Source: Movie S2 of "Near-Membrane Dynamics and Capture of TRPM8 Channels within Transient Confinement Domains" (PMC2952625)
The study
The authors express EGFP-tagged TRPM8 at low level in cultured cells, image the zone at and just beneath the plasma membrane by total internal reflection fluorescence (TIRF) microscopy, and use single-particle tracking to describe how the channel behaves there.

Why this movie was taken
It is part of the basic description under resting conditions, in a transfected F-11 cell (a sensory-neuron-derived hybrid line); a companion movie shows HEK-293T cells. Single panel, one channel: TRPM8-EGFP. The grey scale is inverted, so darker means more fluorescence. Only fluorescence within about 170 nm of the coverslip is excited, and a spot's intensity depends on its distance from the glass as well as on its EGFP content. Imaged at 20 °C. Scale bar 5 µm. There are 100 frames and no printed clock; the caption says 20 s (about 0.2 s per frame), but the methods give 100 ms intervals, so the frame interval is uncertain.

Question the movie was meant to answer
How is TRPM8-EGFP distributed near the plasma membrane of an unstimulated cell, and does its position or intensity change over seconds?

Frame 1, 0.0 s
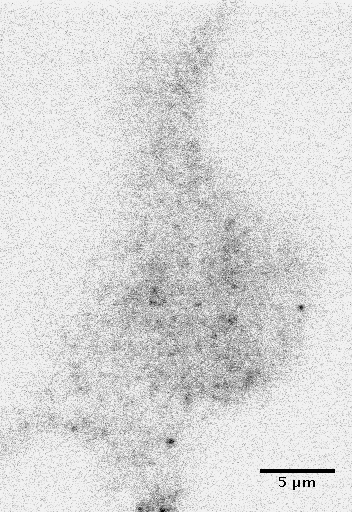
TRPM8 is a tetrameric cation channel that lets sodium and calcium into sensory neurons when cold or menthol opens it. How strongly a cell responds depends partly on how many channels sit in its plasma membrane, a number set by delivery, retrieval and movement within the membrane. This F-11 cell carries TRPM8-EGFP at low level, and TIRF reports only channels in the basal membrane or in organelles just above it. No agonist is present, although 20 °C is itself cool enough to open some TRPM8 in other work, so "resting" does not mean that every channel is closed.

The cell adheres through a broad body that tapers into processes, and TRPM8-EGFP occupies this footprint in two forms. Most is a faint, uneven haze, probably dispersed channels in the membrane plus some in nearby ER. Against it stand sparse puncta: a few under the cell body, isolated strong ones near its margins, and a dense group in the process below it. Such puncta could be transport vesicles, endosomes or channel clusters in the membrane; their intensity cannot separate more channels from closer apposition to the glass. One frame cannot show whether they are mobile or tethered, and the coming seconds test that.

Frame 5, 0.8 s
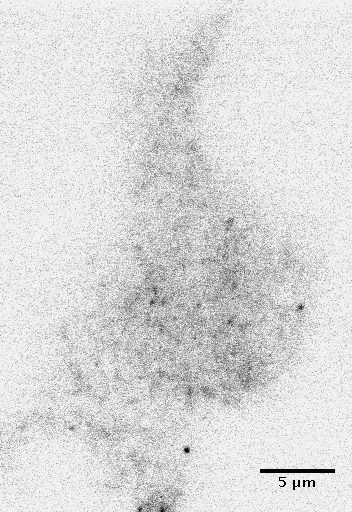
One TRPM8-EGFP carrier now moves while most of its neighbours stay put, so the puncta are not equally mobile. The isolated punctum below the cell body travelled about 1.2 µm in 0.8 s. It covered most of this in the first 0.4 s, at roughly 3 µm/s (about twice that if frames are 100 ms apart), then nearly stopped near the cell margin as a compact, darker spot. That burst is too fast for a large channel diffusing in the membrane and suggests a transport vesicle pulled by motors along a microtubule. With so few steps, a loosely held organelle making a random excursion remains possible. The darkening could mean it settled closer to the glass or merely stopped blurring; no spreading that would indicate fusion is visible.

The puncta at the opposite margin and in the lower process held position, probably tethered. Fainter spots under the cell body only flickered, and the haze kept its overall distribution.

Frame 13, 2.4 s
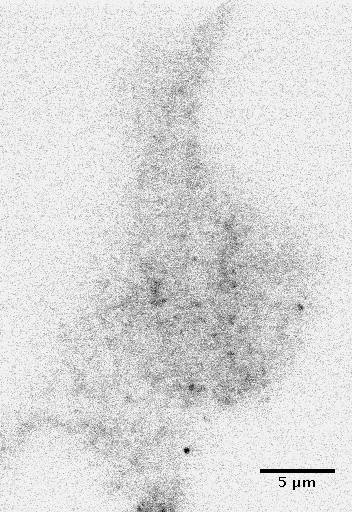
The TRPM8-EGFP carrier that ran toward the margin below the cell body has stayed parked for 1.6 s, compact and about as strong as when it stopped. A fast run followed by a sustained halt fits a motor-driven vesicle that has released its track or been caught by a tether, perhaps cortical actin, better than a loosely held organelle still wandering. It has not dimmed into a spreading cloud, so nothing indicates that it fused and released channels into the membrane.

The punctum at the opposite margin also holds its place, weakening only slightly. At the lower edge of the cell body, a blurred patch resolves into a compact spot from about 1.6 s without a visible approach path. An organelle probably moved closer to the glass there, though local clustering is possible. Other faint spots fade in and out in place, and at this signal level axial movement cannot be separated from noise. The dispersed pool keeps its distribution.

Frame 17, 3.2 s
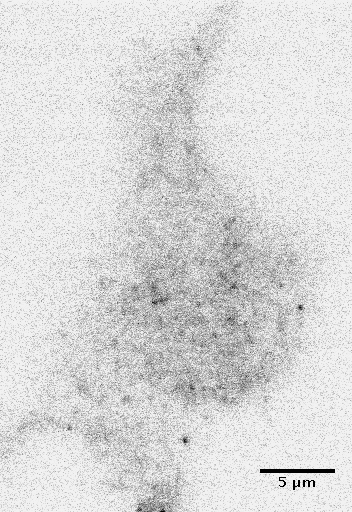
The TRPM8-EGFP carrier below the cell body was only paused. It leaves its resting place and moves about 0.7 µm toward the cell body, creeping roughly 0.1 to 0.15 µm per frame, then making its largest step, near 0.3 µm, between 2.8 and 3.0 s. At 3.0 s it has almost disappeared, leaving a faint smear, and at 3.2 s a compact but weaker spot lies just ahead on the same path. The likeliest reading is that the organelle lifted from the glass and dipped back, perhaps as a motor re-engaged and pulled it off its tether. Its return argues against bleaching or full fusion, which should have spread its channels into the membrane. A second vesicle replacing the first cannot be fully excluded.

The punctum at the opposite margin stays fixed, a good control against stage drift. At the lower edge of the cell body, the compact spot and a fainter neighbour weaken at 3.2 s without spreading, so axial movement or noise could explain it. The dispersed pool is unchanged.

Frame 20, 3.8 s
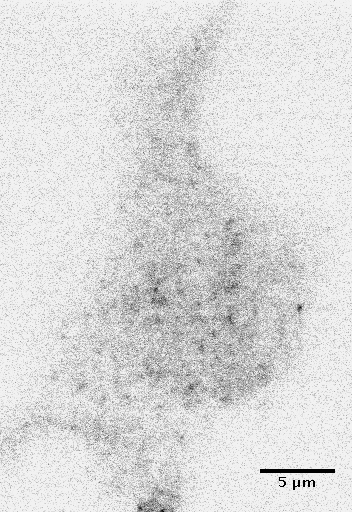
The TRPM8-EGFP carrier below the cell body makes a second stop near the glass and then leaves view. It strengthens sharply at 3.4 s within about 0.15 µm of its 3.2 s position, which supports the idea that the same organelle had lifted and dipped back. By 3.6 s it is weaker and slightly elongated, as if starting to move or deform, and at 3.8 s only a faint smear remains, about 0.3 µm away.

Brightening followed by loss can mark exocytosis, but no widening halo appears. TRPM8 released into the membrane should diffuse too slowly to vanish within a frame, so withdrawal from the evanescent field is likelier, as at 3.0 s. Bleaching of a multi-channel carrier this abruptly is improbable; reappearance nearby would settle it.

The punctum at the opposite margin stays fixed, so focus loss is not the cause. The lower-edge spot persists, making its earlier weakening probably flicker. The dispersed pool is unchanged.

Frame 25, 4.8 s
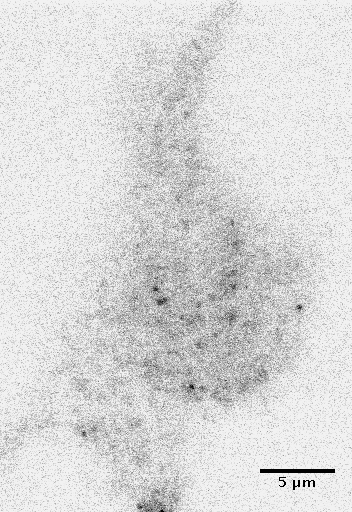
The TRPM8-EGFP carrier below the cell body probably had not fused or bleached. A spot is distinct again at 4.0 s, faint at 4.2 s, strong at 4.4 s and absent at 4.6 and 4.8 s, with its visible positions within about 0.25 µm. An organelle bobbing in and out of the evanescent field, probably on a loose tether, explains this best, though a second vesicle at the same site cannot be excluded. Its last disappearance remains open.

In the side process, a faint spot that had lingered near one site since the start becomes distinct at 4.0 s and sets off. This second carrier moves about 0.6 µm toward the cell in 0.4 s, roughly 1.5 µm/s at the nominal interval, then halts and strengthens by 4.6 s. The run-and-stop suggests that motor transport followed by capture is not peculiar to the first carrier, though the track is short.

Under the cell body, one spot stays fixed while a diffuse patch beside it condenses at 4.6 to 4.8 s, probably an organelle approaching the membrane. The lower-edge and opposite-margin puncta remain anchored, and the dispersed pool is unchanged.

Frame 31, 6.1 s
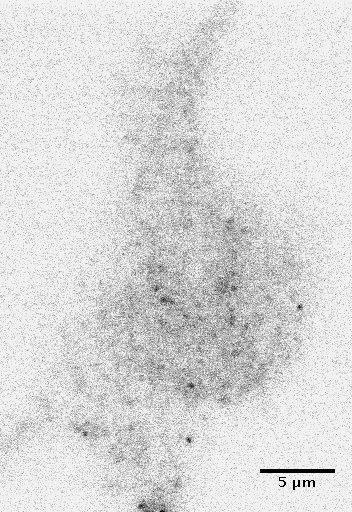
The TRPM8-EGFP carrier below the cell body has probably returned, which argues against fusion or bleaching at 4.6 s. A faint spot surfaces close to its old site at 5.5 s, is lost at 5.7 s, is faint again at 5.9 s and compact and strong by 6.1 s, having shifted about 0.5 µm away from the cell body. Repeated rise and fall with small lateral steps fits a tethered vesicle exploring the cortex, although a second vesicle remains possible.

A third organelle starts out from the edge of the dense group in the lower process. It is distinct by 5.5 s, strongest at 5.7 s, and has crept about 0.4 µm toward the cell body by 6.1 s while weakening. At about 0.7 µm/s (nominal interval), this could be slow motor transport or a loosely held vesicle; the path is still short.

The side-process carrier has stayed within about 0.15 µm of its halt, consistent with capture. Under the cell body, the condensed patch rounds up at 5.7 s, then elongates again without leaving: probably a flexible tubular endosome or two adjacent vesicles. The lower-edge and opposite-margin puncta stay anchored, and the dispersed pool is unchanged.

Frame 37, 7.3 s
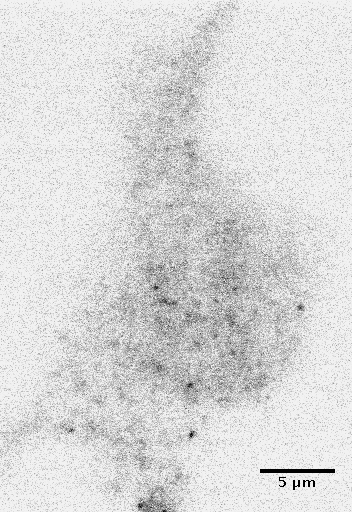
The TRPM8-EGFP carrier in the side process was only temporarily captured: after holding still through 6.5 s, it travels about 0.9 µm outward along the process by 7.3 s, reversing its earlier run toward the cell. Its average speed, about 1.1 µm/s at the nominal interval, and steady course, quickest between 6.7 and 6.9 s, suggest motor transport. Reversal could come from opposing kinesin and dynein on one microtubule, or from a switch of tracks; neither is labelled.

The organelle that left the dense group continues toward the cell body. It creeps a further 0.5 µm by 6.5 s, almost fades, then is distinct at 7.1 s at nearly the same place. Its departure is therefore real, and it seems to pause there before 7.3 s.

The carrier below the cell body disappears once more at 6.5 s, returns faintly at 6.7 s about 0.3 µm closer to the cell body, and stays strong from 6.9 s. Reappearance without a lasting halo again favours axial movement over fusion. The opposite-margin and lower-edge puncta remain anchored, and the tubular patch changes shape without leaving. The dispersed pool keeps its distribution.

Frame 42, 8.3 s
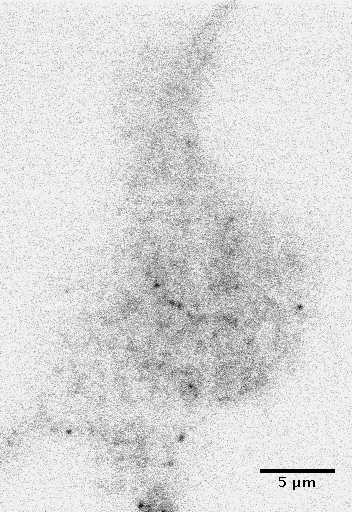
The TRPM8-EGFP carrier below the cell body remains confined without being rigidly anchored. It jumps about 0.5 µm away from the cell body by 7.5 s, fades to a weak spot at nearly the same place at 7.7 s, recovers, then steps about 0.3 µm toward the cell body and back. By 8.3 s it is weaker again, only about 0.7 µm from its 7.3 s position. These reversing steps suit a flexible tether or local cortical confinement better than sustained motor transport.

The organelle that left the dense group runs on toward the cell body. It covers about 1 µm by 8.3 s, most of it after 7.7 s at roughly 1.3 µm/s (nominal interval). A pause followed by renewed directed movement suggests motor transport, here opposite to an outward delivery. The side-process carrier has halted and is more distinct by 8.3 s, consistent with recapture near the membrane.

Under the cell body, the tubular patch creeps about 0.6 µm away from its neighbour and resolves into two foci at 8.3 s; slow transport of paired vesicles or a beaded tubule is possible. The opposite-margin punctum stays fixed, ruling out drift, and the dispersed pool is unchanged.

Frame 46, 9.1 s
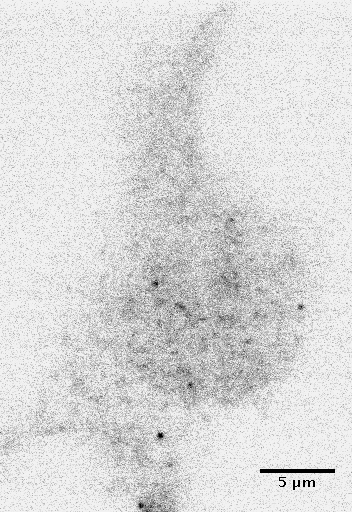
The TRPM8-EGFP carrier below the cell body breaks out of its local confinement and runs again. It travels about 1.4 µm across the base of the lower process between 8.3 and 8.9 s, roughly 2.4 µm/s at the nominal interval, then stops within one frame. It is only a faint smear at 8.5 and 8.7 s, then compact and darker than before at 8.9 and 9.1 s. The nearly straight course suggests that a motor re-engaged, lifted the vesicle off the cortex and delivered it to a new capture site close to the glass. The earlier tethering was therefore reversible. No halo marks fusion, though a second vesicle surfacing at the new site cannot be excluded.

The organelle that came from the dense group has halted part-way to the cell body and holds there through 9.1 s. The side-process carrier slips about 0.5 µm outward and weakens from 8.5 s, but a faint spot remains at 9.1 s, so it has probably lifted slightly rather than left.

The tubular patch stops advancing and its trailing focus fades. The opposite-margin and lower-edge puncta stay anchored, and the dispersed pool keeps its distribution.

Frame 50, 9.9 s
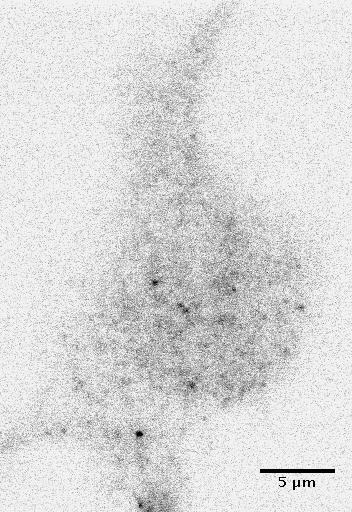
The TRPM8-EGFP carrier below the cell body is caught only briefly before it runs again. It creeps about 0.25 µm by 9.3 s, dims to a faint smear at 9.5 s with hardly any lateral shift, then moves about 1.1 µm across the base of the lower process toward the side process by 9.9 s. That is near 3 µm/s at the nominal interval and again fits motor transport. Dimming before the run suggests the vesicle came off its tether and lifted before a motor pulled it. This time it stays compact and strong while moving, so transport can proceed close to the membrane, and the previous stop was a pause rather than lasting delivery. No halo marks fusion.

The side-process carrier stays where it slipped to, weak but present, so its hold there is continuing. The organelle that came from the dense group holds until 9.3 s, then fades in place, probably rising from the glass.

The tubular patch advances only about 0.2 µm while its two ends sharpen into foci roughly 0.5 µm apart, still compatible with a beaded tubule or paired vesicles. The opposite-margin and lower-edge puncta remain anchored, and the dispersed pool is unchanged.

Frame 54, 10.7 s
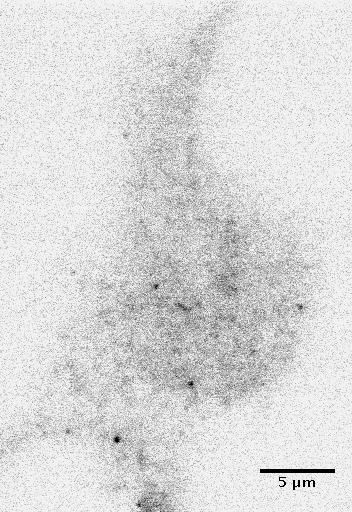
The TRPM8-EGFP carrier at the base of the lower process continues its run toward the side process, so its transport outlasts the last interval. It covers about 1.6 µm by 10.5 s in steps of roughly 0.5, 0.7 and 0.4 µm, near 2.7 µm/s at the nominal interval. The course, compact and strong throughout, fits a motor moving it close to the membrane. At 10.7 s it steps about 0.35 µm nearly at right angles to that course. It may have left its track and swung on a tether, or switched to a crossing filament; one step cannot decide. No halo suggests fusion.

Under the cell body, the spot beside the tubular patch, which had crept slowly away from the lower edge over the last couple of seconds, springs about 0.3 µm back by 10.5 s. With the opposite-margin punctum still, a slack or elastic tether is likelier than rigid anchoring. The tubular patch thins into a fainter, more continuous line at 10.7 s, which favours a tubule over paired vesicles without proving it. The side-process carrier creeps about 0.35 µm back toward the cell. The lower-edge punctum and dispersed pool hold position.

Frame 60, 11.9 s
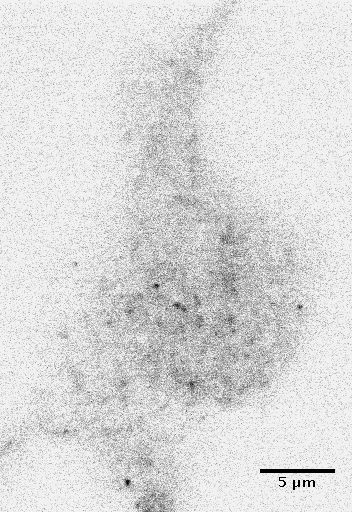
The TRPM8-EGFP carrier has changed direction and now runs outward along the lower process. It covers about 3 µm by 11.9 s in nearly even steps of 0.4 to 0.6 µm, about 2.5 µm/s at the nominal interval. The right-angle step at 10.7 s was therefore the start of this run, not a swing on a tether. Such a straight, sustained course strongly suggests that a motor transferred the vesicle to a crossing microtubule aligned with the process. It is faint and stretched along its path at 10.9 s, then compact and strong again, so a brief blur or lift accompanied the turn without fusion.

The side-process carrier creeps a further 0.3 µm toward the cell by 11.5 s, then turns and moves about 0.4 µm outward by 11.9 s, a second change of direction.

Under the cell body, the tubular patch sharpens into two foci about 0.5 µm apart, so a beaded tubule or paired vesicles both remain possible. A spot beside it is distinct from 11.1 to 11.7 s, then weakens, probably an organelle approaching the membrane and withdrawing. The lower-edge punctum dims in place; the opposite-margin one stays fixed. The dispersed pool is unchanged.

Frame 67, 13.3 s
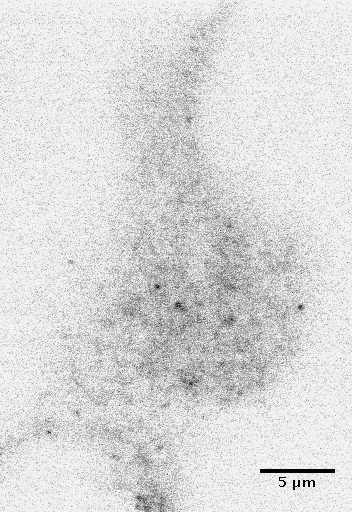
The TRPM8-EGFP carrier ends its long outward run beside the dense group in the lower process, then moves in among it. After a last step of about 0.4 µm it holds nearly still from 12.1 to 12.7 s, then advances in even steps of about 0.3 µm per frame, near 1.4 µm/s at the nominal interval, while weakening. At 13.3 s it is only a faint spot at the edge of the group, but it lies on the same line and spacing, so it is still moving and has probably lifted from the glass. Resuming after a pause suggests that a motor re-engaged. Nothing indicates fusion, and its weakening is not evidence of channel insertion.

The side-process carrier continues outward for about 1.1 µm, slowing until it halts near 13.0 s, so motor transport is likely there too. A spot surfaces in the upper process by 12.3 s and shifts roughly 0.4 µm outward, probably a vesicle nearing the membrane and loosely held.

The tubular patch contracts toward one focus at 13.3 s, fitting a flexible tubule. The opposite-margin and lower-edge puncta and the dispersed pool hold position.

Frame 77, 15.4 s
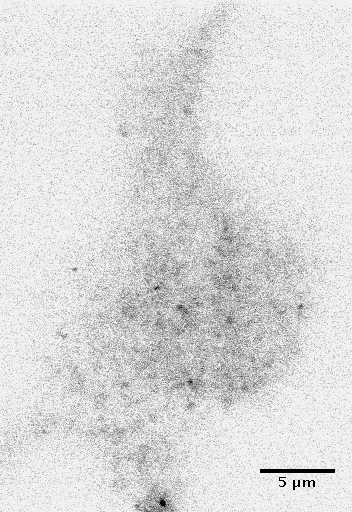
The TRPM8-EGFP carrier darkens again within the dense group and creeps on across the lower process. By 13.5 s it is once more compact and strong, only about 0.25 µm beyond its faint 13.3 s position on the same line, so this strongest punctum in the field is most likely the same vesicle come back close to the glass, not a new one. It advances about 1.5 µm by 15.4 s, slowing gradually, at an average near 0.8 µm/s (nominal interval). That is well below its earlier runs and fits motor pulling against drag, or drift along the cortex. It dims at 14.3 s and recovers without a halo, so fusion is not supported. A resident punctum at the group's flank keeps its site as the carrier passes, so residents and traveller are held differently.

The upper-process punctum creeps about 0.5 µm outward. The side-process carrier shifts 0.3 to 0.4 µm outward and weakens. Another punctum surfaces on the upper process's flank from about 14.3 s and holds near its site.

The tubular patch stretches out again after its contraction, still compatible with a flexible tubule. The opposite-margin punctum flickers in place, and the dispersed pool keeps its distribution.

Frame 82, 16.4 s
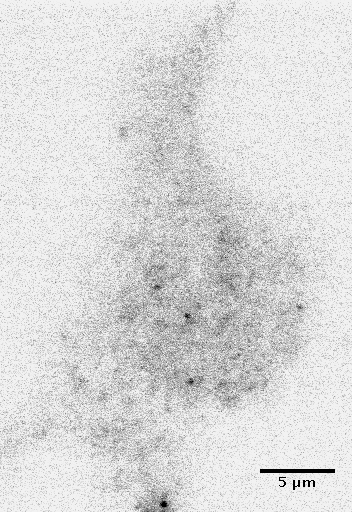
The strongest TRPM8-EGFP punctum in the lower process has stopped its creep: it shifts by only about 0.1 µm in this second and stays dark. Slow movement followed by arrest close to the glass fits recapture of the organelle by the cortex. It casts no spreading halo, so retention near the membrane is supported but insertion of channels is not.

Under the cell body, the tubular patch creeps about 0.7 µm toward the lower edge, mostly by 16.0 s. Its trailing end closes on the leading end along the patch's own axis, and by 16.4 s it is largely one compact focus. This second contraction favours a flexible tubule, though one of two paired vesicles lifting away would look similar.

The neighbouring spot, lower-edge punctum and opposite-margin punctum keep their places, so the creep is not drift. A small spot near the cell's side margin is lost by 15.8 s, and the upper-process punctum fades in place, probably by axial withdrawal. The dispersed pool is unchanged.

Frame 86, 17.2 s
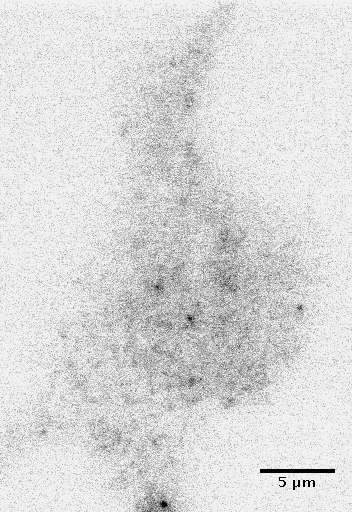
Most TRPM8-EGFP organelles are now held in place, and the few movements left are slow. The strongest punctum in the lower process has not moved measurably for another 0.8 s and remains dark, so its recapture is holding. It shows no spreading halo that would suggest channel insertion.

The contracted patch under the cell body stays essentially one focus and creeps a further 0.25 to 0.3 µm toward the lower edge in small, steady steps, about 0.35 µm/s at the nominal interval. That is far below the earlier runs and fits a loosely held organelle dragged along the cortex. Its failure to stretch again leaves a flexible tubule versus paired vesicles unsettled.

The lower-edge punctum fades in place into a diffuse patch, probably rising from the glass, though its earlier dimming proved reversible. In the upper process, a weak punctum is again distinct at 16.6 and 17.0 s near its former site, supporting axial withdrawal rather than loss. The neighbouring and opposite-margin puncta stay fixed, and the dispersed pool is unchanged.

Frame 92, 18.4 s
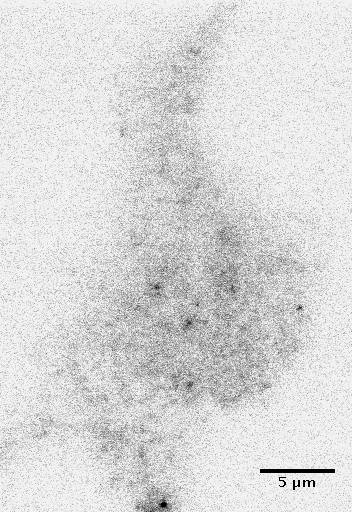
The TRPM8-EGFP organelles remain captured near the membrane, with no new fast run. The strongest punctum in the lower process has held its site for another 1.2 s, still dark and without a halo, so its retention outlasts many of the earlier pauses and nothing shows it inserting channels.

The contracted patch under the cell body loosens again. It broadens at 17.4 and 17.6 s, then becomes a short, obliquely elongated body from 18.0 s, while creeping about 0.3 µm toward the lower edge. Changing shape and orientation without separating fits a flexible tubule, but does not exclude paired vesicles.

The lower-edge punctum sharpens from its diffuse state and shifts about 0.25 µm in nearly the same direction, mostly after 17.8 s, so it is not rigidly anchored. The neighbouring and opposite-margin puncta stay fixed, ruling out stage drift; a local cortical or organelle movement could carry both, or the match may be chance. The upper-process flank punctum is distinct again at its old site. The dispersed pool is unchanged.

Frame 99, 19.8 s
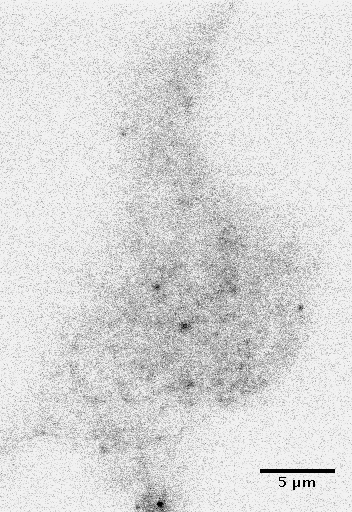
The strongest TRPM8-EGFP punctum in the lower process is loosely retained: it holds until about 19.0 s, then creeps roughly 0.25 µm across the process while staying dark. That renewed drift fits a slack tether or slow cortical movement better than rigid capture.

The patch under the cell body broadens at 18.6 and 18.8 s, then tightens into one darker focus by 19.4 s, ending about 0.35 µm from its 18.4 s site. A flexible tubule shortening or settling closer to the glass is likely, though paired vesicles overlapping would look similar. The lower-edge punctum holds its site and turns diffuse again at 19.8 s; its neighbour and the opposite-margin punctum stay fixed.

As the movie ends, the dispersed pool has kept its distribution throughout, while organelles alternated between motor-like runs, creeping and tethering. Much of their intensity change was reversible, as axial movement would produce. No fusion was demonstrated, so this cell shows active trafficking without measured delivery of channels to the membrane.

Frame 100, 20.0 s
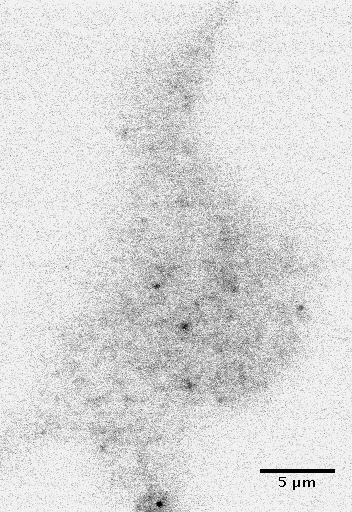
The TRPM8-EGFP organelles do not visibly change in this last frame. The strongest punctum in the lower process stays dark and within about 0.1 µm of its site, and the contracted patch under the cell body remains a single focus. Its neighbour and the lower-edge and opposite-margin puncta also hold position, with differences no larger than frame-to-frame flicker. One 0.2 s step is too short to show whether the recent creeping has ended, but it contains no fast run and no halo that would suggest fusion.

The dispersed pool keeps its distribution. In this unstimulated cell, the organelle pool is therefore the part that visibly redistributes over seconds. A stable haze does not mean immobile channels, because individual TRPM8 channels diffusing or exchanging within it would leave the overall pattern unchanged; following them would need single-particle tracking or photobleaching.

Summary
In other work TRPM8 reaches the plasma membrane in vesicles carried along microtubules and fused with the help of VAMP7 (PMC4742910), so carrier traffic helps set how many channels can respond to cold. In this F-11 cell, TRPM8-EGFP occupies a dispersed pool, probably membrane plus some nearby ER, and sparse puncta, many of them probably organelles. The pool kept its distribution and level for 20 s, while puncta ran, crept or stayed put. One carrier ran to the lower margin of the cell body by 0.8 s, then paused and repeatedly faded and returned from 3.0 to 8.3 s. It ran again from 8.3 s, turned at 10.7 s and travelled about 3 µm along the lower process. It then entered a dense group, almost fading at 13.3 s, crossed it more slowly and was held from about 15.6 to 19.0 s. A side-process carrier ran, paused and reversed more than once. A third organelle left the group at 5.5 s and moved about 2 µm toward the cell body by 8.3 s. An elongated body under the cell body crept and changed shape. The opposite-margin punctum stayed fixed, excluding stage drift. No fusion was demonstrated.

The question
The movie answers this partly. Distribution is clear: a dim, uneven haze across the footprint plus sparse discrete puncta, as at 0.0, 9.9 and 20.0 s. Positions do change over seconds, but unequally: compare the carrier at 8.3 to 11.9 s with the fixed opposite-margin punctum. Even some apparently anchored puncta creep: the lower-edge one shifted about 0.4 to 0.5 µm inward between 1.6 and 17 s. Intensity also changes, often reversibly (4.0 to 6.1 s), which fits movement toward and away from the glass better than channel gain or loss. The opposite-margin punctum dimmed by roughly a quarter while the haze did not, by slow lifting or local bleaching. TIRF alone cannot separate these; in other work many near-membrane TRPM8 structures were still intracellular (PMC4742910). The movie does not show whether individual channels in the haze move, or whether any carrier inserts them. Speeds would double if frames were 100 ms apart, and one cell cannot show what is typical.

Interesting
1. The carrier turned nearly at right angles at 10.7 s and kept running, stretched and faint for a frame. It probably switched between crossing microtubules. I am moderately confident; brief dimming leaves some identity doubt. Nocodazole nearly stopped such structures in other cells (PMC4742910), so labelled microtubules with fast two-colour TIRF would be the direct test. Its runs, near 2.5 to 3 µm/s, exceed the 0.58 µm/s average reported there, which pools all tracks.

2. Carriers stopped near the glass, were held, then left again (0.8 to 8.3 s; side process, 4.4 to 12.9 s). Reversible cortical capture could keep TRPM8 in reserve close to the membrane. I am fairly sure of the pauses, but unsure of tethering or a reserve role. Actin disruption, Rab or exocyst markers, and a pH-sensitive tag on an extracellular loop would separate tethering from fusion.

3. The body under the cell body alternated between elongated, two-focus and compact forms, creeping about 2 µm between 4.8 and 20.0 s. It could be a tubular carrier or endosome, or paired vesicles. My confidence is low. Super-resolution imaging with LAMP1 and Rab7, which marked mobile TRPM8 structures elsewhere (PMC4742910), alongside recycling-endosome markers, would decide.

